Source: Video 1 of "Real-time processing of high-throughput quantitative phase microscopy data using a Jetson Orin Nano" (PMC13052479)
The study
The authors build a processing pipeline on a small embedded GPU computer for holographic cytometry, in which flowing cells are imaged by off-axis interferometry under pulsed 640 nm light, and test it on human red blood cells.

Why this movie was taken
It is an example of the phase video the pipeline produces. Red blood cells from healthy donors, unstained and diluted in 20% bovine serum albumin, are pumped through a microfluidic channel at 30 µL/min. Colour represents phase delay of light in radians, after unwrapping and background subtraction (a curve fitted to each row, plus removal of signal constant over time); there is no fluorescence. One panel, a very long, narrow field. These full-field frames precede digital refocusing, which is done on cropped cells. Captured at 300 frames per second (about 3.3 ms apart) for 1 s, played at 10 frames per second. No scale bar; from the stated pixel size the field is about 830 by 20 µm.

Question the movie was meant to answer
What does the processed phase video of flowing cells look like, and how cleanly do cells stand out from the background?

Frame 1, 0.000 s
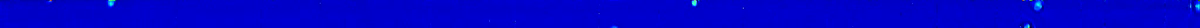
The cells are human red blood cells suspended in concentrated albumin and pumped through a microfluidic chip. A mature red cell has no nucleus or organelles. It is essentially a flexible membrane and spectrin skeleton around a dense haemoglobin solution, normally a biconcave disc about 7-8 µm across that deforms under shear and so passes through narrow capillaries. Haemoglobin raises the cell's refractive index above that of the medium, so each cell slows light without any stain. The delay reports cell thickness multiplied by that index difference, and thus relates to haemoglobin content. Albumin raises the medium's own index, which narrows the difference, and probably also slows settling.

The experiment asks whether cells carried by flow stand out cleanly enough to be measured one by one; it applies no biological stimulus. In earlier holographic cytometry of the same kind, the field spans many parallel channels, each about 40 µm wide (PMC8465484, PMC10419148), so this strip probably also cuts across a row of channels rather than along one.

At this moment the suspension is sparse: a handful of compact, cell-sized phase peaks lie far apart, some cut off by the strip's edges, amid mostly uniform medium. The cells appear single, with no obvious large aggregates, but no central dimple is clearly resolved, so disc shape and orientation cannot be judged before refocusing. One frame cannot yet show flow.

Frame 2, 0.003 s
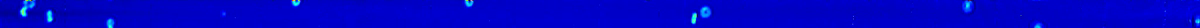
Flow carries the red cells straight across the strip's narrow width. At least four cells near the entry edge in the previous frame reappear at the same place along the strip, about 10-16 µm farther across, after 3.3 ms: roughly 3-5 mm/s. One that was only a fragment at the edge is now a whole cell; others are already leaving at the opposite edge. Cells that were farther downstream have gone, so many in view are new arrivals.

The new cells lie at different orientations. One cut by the strip's edge forms a ring with a weaker centre, as expected for a biconcave disc seen face-on, whose dimple holds less haemoglobin along the light path. Nearby, a cell roughly 8-9 by 4 µm, slightly waisted, is probably a disc near edge-on; its stronger delay fits the longer path through haemoglobin. A curved cell touches the ring; it may be tilted or bent by shear, and the pair may adhere or merely overlap in projection. Unlike in the first frame, shape is therefore partly readable before refocusing.

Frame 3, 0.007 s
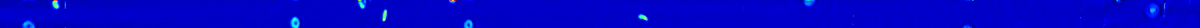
Flow keeps carrying the red cells straight across the strip, from the same entry edge to the same exit edge. The face-on disc in the close-up and at least two others, farther along the strip, each advance about 14-16 µm while hardly shifting along its length. That gives roughly 4-5 mm/s, so only cells that have just entered stay in view for a second exposure. Parallel paths fit laminar flow, in which cells keep to their streamlines.

The tracked disc keeps its weaker centre, so it neither tumbled far nor lost its biconcave form over 3.3 ms. Its curved neighbour was far enough downstream to have left, so adhesion remains untested. Newly arrived cells include slender profiles, probably near edge-on, beside rings, so orientations remain mixed. One broad, faint cell is probably out of focus at another depth.

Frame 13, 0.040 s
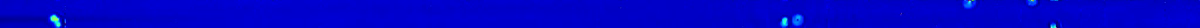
Flow has replaced every red cell in view several times over these 33 ms, since a cell crosses the strip in only about 4-7 ms. The cells now present are a new sample of the suspension rather than earlier cells that have changed. Cells caught in consecutive exposures still move straight across the strip, but not all at the same speed: some advance about 14-15 µm per 3.3 ms and at least one only about 10 µm, or roughly 3-4.5 mm/s. This extends the earlier estimate and fits laminar flow, in which cells nearer a wall move more slowly, though their depths are not measured.

Cell density stays low and orientations remain mixed, with a ring-like, face-on disc lying beside a compact, probably tilted cell. In the close-up, two joined lobes about 10 µm long could be one bent cell or two touching or overlapping cells. The faint low-phase band beside them is probably a row-fitting error, which could bias measured delay.

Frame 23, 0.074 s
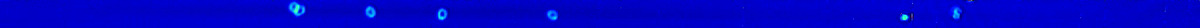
Flow keeps supplying new red cells, so every cell now in view entered after the previous frame. The few caught in consecutive exposures still cross the strip's narrow width in the same direction by about 14-16 µm per 3.3 ms, so flow has neither slowed nor reversed. Arrival is uneven: the strip holds about one cell near 0.05 s and nine or so near 0.06 s, probably the chance spacing of a dilute suspension.

The sample now includes several face-on discs with weak centres, showing the biconcave form survives transport. Slender cells that passed earlier gave the strongest delay, supporting the edge-on reading, because light crosses more haemoglobin there. Two rings overlap with extra delay where they cross, as expected when delays add; whether the cells adhere or merely pass at different depths is unresolved.

Some cells toward one end of the strip showed a strong centre within diffraction fringes. Defocus probably masks their dimple, so this should not be read as spherocytosis.

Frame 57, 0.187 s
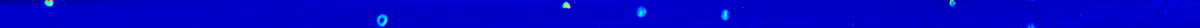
Flow keeps replacing the sample: any cell leaves within about 4-7 ms, so over these 113 ms the differences are between cells, not changes in one cell. Cell number stays low and uneven, from about two to eleven in view.

Enough cells have now passed to reveal the chip's layout. Their paths fall into about fourteen bands, each 36-40 µm wide, separated by gaps of about 20 µm that no cell enters; stationary dotted lines lie at many band edges. The strip therefore looks across parallel channels, and the dotted lines are probably side walls. Speed depends on place within a channel: cells in its middle advance about 16 µm per 3.3 ms and cells beside a side wall about 10-12 µm, the profile expected of laminar flow slowed at walls.

Slender, strongly delaying cells mostly lie with their long axis along the flow. In shear, discs in other studies can roll like wheels (PMC8767062), which would present this edge-on profile; rolling here is a guess, since no single cell is followed turning. Face-on rings still pass, so many discs are not in this posture.

Different cells near the same end of the strip again show central peaks and fringes while rings elsewhere look clean, strengthening the defocus explanation. A few irregular, very strong signals could be folded or overlapping cells, or phase-unwrapping errors.

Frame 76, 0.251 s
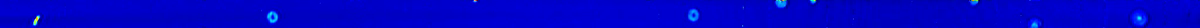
Flow goes on bringing new red cells through the channels. Any one cell leaves within a few milliseconds, so these 64 ms again compare different cells. Arrivals remain sparse and irregular, fitting chance spacing in a dilute suspension.

Face-on or slightly tilted discs outnumber clearly slender profiles. The slender, strongly delaying cell in the current frame lies oblique, about 25° from the flow, but among the few slender cells of this interval nearly all lie within 30° of it. The flow-aligned bias therefore persists, although most discs do not show an edge-on profile. Rolling remains possible, but no cell is seen turning.

Toward one end of the strip, successive cells again show a central peak, and in the close-up the latest is broad and weak with a surrounding halo, while rings elsewhere keep clear dimples. Because the channel a cell occupies predicts this appearance across unrelated cells, defocus, perhaps from a tilted focal plane, is likelier than a subset of abnormal cells. Between arrivals the medium there returns to a nearly flat phase, so even these blurred cells stand out.

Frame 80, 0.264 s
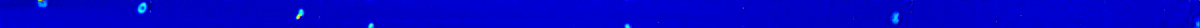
Flow continues to bring fresh red cells across the strip in about 4-7 ms, so over these 13 ms the suspension was resampled roughly twice. Pairable cells advance mostly 12-15 µm per 3.3 ms, but a compact, strongly delaying one advances only about 10 µm. It travels at the very edge of its channel, where the side wall slows the fluid, so its low speed reflects its streamline rather than its shape.

Orientations stay mixed: face-on rings pass alongside two slender cells aligned nearly with the flow. In the close-up, a two-lobed cell about 9 µm long advances roughly 15 µm, and its trailing lobe then gives stronger delay. Shear may be turning it more edge-on, but the strip's edge cuts it off, so rotation is not established. As it leaves, a weaker patch appears opposite, at the entry edge, with no cell following. This is probably a wrap-around processing echo, so edge-cut cells may be miscounted.

Near one end, another halo-ringed cell further supports defocus.

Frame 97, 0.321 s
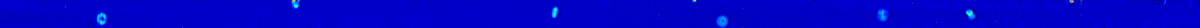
Flow keeps exchanging the red cells: 57 ms covers many transits, so the current set, about six cells plus edge fragments, is unrelated to the previous one. Supply peaked at about thirteen cells at 0.270 s, the most so far, and had fallen to about two by 0.280 s, so chance spacing makes throughput very uneven.

Orientation again varies from cell to cell at one place in the chip. A round disc about 8 µm across with a weak centre is followed 10 ms later by two slender cells, roughly 8-9 by 3 µm, with stronger delay. These dimensions fit normal discs seen face-on and edge-on. One slender cell is slightly curved, probably bent by shear or tilted.

Slender cells travel no slower than the others: one entering near 0.300 s had advanced about 15 µm, and was leaving, one exposure later.

Cells cut by the entry edge often show very strong delay right at that edge, whereas those cut by the exit edge rarely do. This is probably a processing artefact rather than extra haemoglobin, so edge-cut cells are poor evidence of orientation.

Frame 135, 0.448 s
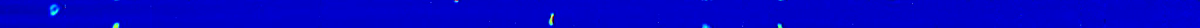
Flow keeps renewing the sample: 127 ms spans many transits, and all the cells from the previous frame have gone. Arrivals remain sparse, and the close-up region is cell-free in most of the sampled exposures.

The biconcave form recurs in unrelated cells. One disc, about 7-8 µm across, has an evenly weaker centre; the latest is narrower, with delay concentrated along one side, as expected for a tilted disc. In the current frame, a slender, slightly curved cell lies nearly along the flow and gives the strongest delay of any cell clear of the edges, fitting an edge-on, perhaps bent, disc. Earlier, a hooked cell and a cap-shaped one passed close together. Shear may have folded them, but tilt could produce similar outlines.

Several cells leaving at one long edge have faint partners directly opposite. This repeated pairing strengthens the wrap-around echo explanation. A slightly low-phase band flanking the evenly ringed disc likewise supports row-fitting error. Central peaks still cluster toward one end, consistent with defocus.

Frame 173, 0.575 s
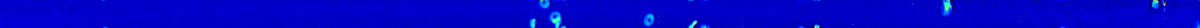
Flow keeps delivering unrelated red cells, and their arrival is strikingly uneven: the strip held only one or two at moments around 0.51-0.53 s but now holds about twelve, counting edge fragments. In one channel near mid-strip, two ringed discs and two or more partial cells lie within roughly 20-25 µm. The two rings are separated by medium, so this is probably a chance cluster rather than a rouleau, the face-to-face stack that in other work needs plasma proteins such as fibrinogen or other large polymers. The lower ring appears to touch a fragment, so contact there is unresolved.

Discs with weak centres still recur among slender or tilted cells, and nearly all the slender ones in this interval lie along the flow. A narrow, strongly delaying cell passed with a low gap inside, probably an edge-on disc whose steep phase was unwrapped wrongly, not a perforated cell.

In the close-up, new cells again have filled centres and halos, supporting local defocus. The sharp signal beside the latest lies on the stationary dotted line that marks its channel's side wall, so it is probably an artefact at the wall, not a cell fragment.

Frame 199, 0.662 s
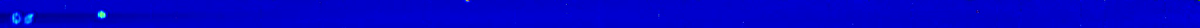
Flow has again replaced every red cell several times over these 87 ms, and supply stays irregular: about one cell near 0.59 s, nine or so near 0.63 s, one again just before 0.66 s, and now three plus an edge fragment, with most of the strip cell-free.

Orientation still varies: ringed discs pass beside slender cells. One of these, about 7 by 3 µm, gives strong delay, as expected edge-on. Of the three current cells, two lie side by side in the channel at the very end of the strip; one shows a clear weak centre and the other only a trace, so the first is nearer face-on. The third is only about 5 µm across, with a strong peak. It could be a folded or rounded cell, but one exposure cannot exclude tilt or defocus.

The medium beside these cells shows a low-phase band along the rows they occupy. This supports row-fitting error, probably worst where cells near the strip's end pull the fit, and could lower their apparent haemoglobin content. Dotted flaws persist at the channel edges without cells, so they are not cellular. Isolated specks inside a channel also stay put for about 0.1 s while cells stream past, so they too are artefacts.

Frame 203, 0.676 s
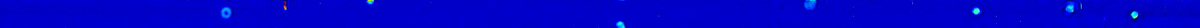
Flow has again replaced every red cell, and supply has rebounded from three cells and a fragment to about seven, counting edge-cut cells. Cells caught twice still cross straight over, by about 11-14 µm per 3.3 ms, so the speed spread persists. One ringed disc kept its weak centre while crossing, again showing no shape loss during transit, and the clearest current ring is also biconcave.

Two cells refine the edge warning. One gave very strong delay at the entry edge but only moderate delay once inside, supporting an edge artefact. In the close-up, however, an oblique, elongated cell kept its strongest delay in its trailing part after moving clear of that edge, so some edge signals may be real, probably from a tilted or folded cell.

The low-phase band vanished as soon as the cells sharing its rows left, strengthening the row-fitting explanation. Near the far end, unrelated cells still show central peaks, consistent with defocus. A tiny, very strong signal is probably an unwrapping error or a slender cell.

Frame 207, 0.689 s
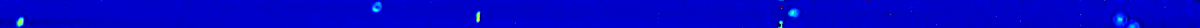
Flow carries in another fresh set of red cells, about seven including edge-cut ones, and those caught twice cross by roughly 12-16 µm per 3.3 ms. In the close-up, three unrelated cells pass through the same channel on separate streamlines, some 8-20 µm apart. A face-on disc about 7 µm across enters with a very strong edge signal that is absent one exposure later, when its weak centre shows: an edge artefact. A crescent-shaped cell follows; shear may have folded it, but its notch could also be wrongly unwrapped phase. The latest cell, about 6-7 by 4 µm, keeps its strong delay well inside the strip, so this signal is probably real, from a tilted disc.

The tiny, very strong signal noted previously advanced about 12 µm with the flow, so it came from a cell, probably edge-on with an unwrapping error. Near the far end, two neighbouring halo-ringed cells travel together, which may reflect similar flow speeds rather than adhesion.

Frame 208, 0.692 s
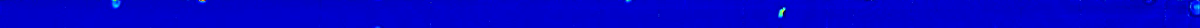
Flow almost completely exchanges the red cells in this single 3.3 ms interval. Only one is confidently traced: a ringed disc advances about 13 µm straight across (roughly 4 mm/s) and is now a faint remnant cut by the exit edge. The other cells were far enough downstream to leave at that speed, so their loss needs no flow change.

The halo-ringed pair in the close-up has left, so adhesion remains untested. The medium there is almost flat again, with no lasting trace of the cells. A new, weak patch with a dark fringe at the entry edge, on a path beside theirs, is probably the leading part of another defocused cell.

Elsewhere, most arrivals are cut by the entry edge, so their orientation is uncertain. An elongated, curved cell is already well inside the strip and gives strong delay, probably a disc near edge-on, perhaps bent by shear. Having been seen only once, it cannot show active bending.

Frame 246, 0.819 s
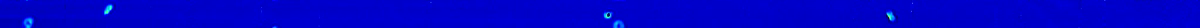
Flow has renewed the red cells many times over these 127 ms, so the current six or so, counting an edge-cut one, are unrelated to the previous set. Supply ranged from about eleven cells near 0.73 s to about two at 0.76 s.

The slender profiles now give better evidence of the biconcave form: around 0.78 s, cells roughly 8 by 3 µm were pinched at mid-length, as expected for discs seen edge-on, where the dimples narrow the waist. Dark flanks beside them probably reflect diffraction or phase error and may exaggerate the pinch.

Focus changes steadily along the strip. Taking all roundish cells so far, about two-thirds in the first six channels show a weak centre, about half in the next three, and almost none in the last five, where central peaks and halos take over. Healthy cells should not sort themselves by channel, so a tilted chip or focal plane is the likeliest cause. Some pinched cells at that end still had sharp outlines, so depth and orientation probably contribute too.

Currently, a small ring, about 5-6 µm across, has a strong rim and very dark centre beside an ordinary disc. It could be a tilted or cup-shaped cell, but an unwrapping error could hollow its centre too.

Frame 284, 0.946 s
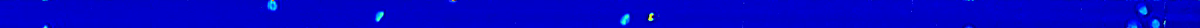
Flow keeps exchanging the red cells: 127 ms spans many transits, so the present set, about eight including edge-cut cells, is again unrelated to the last. Supply fell to a single cell at moments and had reached about eleven just before this frame.

The thinnest profiles so far strengthen the edge-on reading. Around 0.86-0.88 s, unrelated cells about 7 µm long but only 2-3 µm wide gave strong delay, close to the known thickness of a normal disc. Rings passed in neighbouring exposures, so many discs are not edge-on, but almost all the slender cells lie within 30° of the flow, one of them oblique near 0.86 s, and hardly any lie across it. This now looks like a lasting preference. Rolling on edge would give it, whereas discs tumbling end over end should sometimes show a slender profile across the flow; turning itself is still not seen. In the close-up, a clean face-on disc, about 7 by 8-9 µm, kept the expected weak centre.

Two rings passed touching or overlapping near 0.92 s. Now three or more blurred cells lie within about 20 µm at the far end; chance crowding is likelier than aggregation, though adhesion is untested. A small, notched cell with very strong delay could be folded or wrongly unwrapped.

Exiting cells in the close-up again have faint patches directly opposite, supporting the wrap-around echo.

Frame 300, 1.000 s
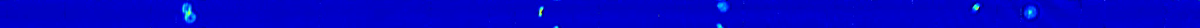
Flow keeps delivering unrelated red cells to the end of the movie: these 54 ms span many transits, and numbers vary from about two cells at one moment to about eleven in the last-but-one exposure and roughly eight now, counting edge-cut ones.

Two ringed discs now lie with centres about 7 µm apart, touching or overlapping, yet each keeps its own weak centre. Their rims are visible face-on, so this is not a side-on rouleau. One exposure cannot separate adhesion from overlap at different depths, but over the whole second oversized, touching-or-overlapping outlines number about as many as random placement predicts (25 against roughly 20), so there is no sign that cells attract one another. A slender, slightly curved cell gives strong delay, as expected near edge-on; similar profiles passed earlier among face-on discs. In the close-up, a disc about 7 µm across had an uneven rim, probably from tilt, and the medium then returned to nearly flat phase.

Across the second, no lasting trend in cell form or speed appears. Single cells stand out clearly, but edge cuts, defocus, row-fitting bands and unwrapping errors still limit judgements of shape and haemoglobin content.

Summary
Human red blood cells, flexible membranes packed with haemoglobin, are carried through about fourteen parallel channels in concentrated albumin. Each channel is 36-40 µm wide, and the strip looks across the whole row (clear by 0.187 s). Haemoglobin slows light more than the medium does, so each cell appears without stain, and delay rises with the haemoglobin along the light path. Cells cross the strip's narrow width at about 3-5 mm/s (first tracked at 0.000-0.003 s), fastest in mid-channel and slowest beside the side walls, as laminar flow predicts. They leave within about 4-7 ms, so the movie samples a stream of different cells rather than following any one. Supply was uneven throughout, from about one cell (0.590 s) to thirteen in view (0.270 s).

Face-on discs with weak centres (several at 0.074 s) passed among slender, strongly delaying cells, probably discs near edge-on (0.448 s). Slender cells lay mostly along the flow from start to end. Discs caught twice kept their weak centres while crossing. Halo-ringed, central-peaked cells dominated the last five channels (0.689 s), probably through defocus. No lasting trend in cell form or flow appeared.

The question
The movie answers this partly. It clearly shows what the phase video looks like: sparse, mostly separate red cells in a nearly flat medium. At 0.074 s, rings with weak centres stand out cleanly, and at 0.448 s so does a slender cell. The medium returned to nearly flat phase after cells left (0.692 s), apart from small stationary specks inside channels and dotted flaws along the side walls.

Cleanliness is not uniform. Entry-cut cells give falsely strong signals, exit-cut cells usually cast a faint echo at the opposite edge (0.321 s, 0.689 s, 0.946 s), low-phase bands share rows with cells (0.662 s), and defocus hides dimples in the channels at one end. Detection is therefore well supported, but accuracy of haemoglobin content cannot be judged without a reference measurement. Discs look slightly longer along the flow (about 9.0 by 8.3 µm), but rigid beads in the companion movie show a similar elongation, so this is not evidence of stretching.

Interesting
1. Slender cells keep one orientation. Of 95 measured, about 85 lay within 30° of the flow and only two lay across it. In other work, discs in a viscous medium under moderate shear roll like wheels (PMC8767062), which would look like this from above; discs tumbling end over end should also show slender profiles across the flow. I am confident of the alignment but not of rolling, because no cell is followed turning and the channel depth is not known here. Earlier chips of this kind were only about 5 µm deep (PMC8465484), too shallow for a flat disc to stand fully upright. Test: image a longer path at higher frame rate, varying shear, depth and medium viscosity.

2. Some cells are curved, notched or compact (0.383 s, 0.662 s, 0.946 s). Shear may fold them, or they may be less deformable or cup-shaped cells. Confidence is low, because tilt, defocus and unwrapping errors can look similar. Test: refocus the crops, then compare flow rates and chemically stiffened cells.

3. Some discs touch or overlap (0.074 s, 1.000 s). Oversized, overlapping outlines number about as many as chance predicts (25 against roughly 20), so overlap at different depths is likelier than adhesion; rare weak contacts cannot be excluded. Test: track pairs downstream and measure their depths across albumin concentrations and cell densities.

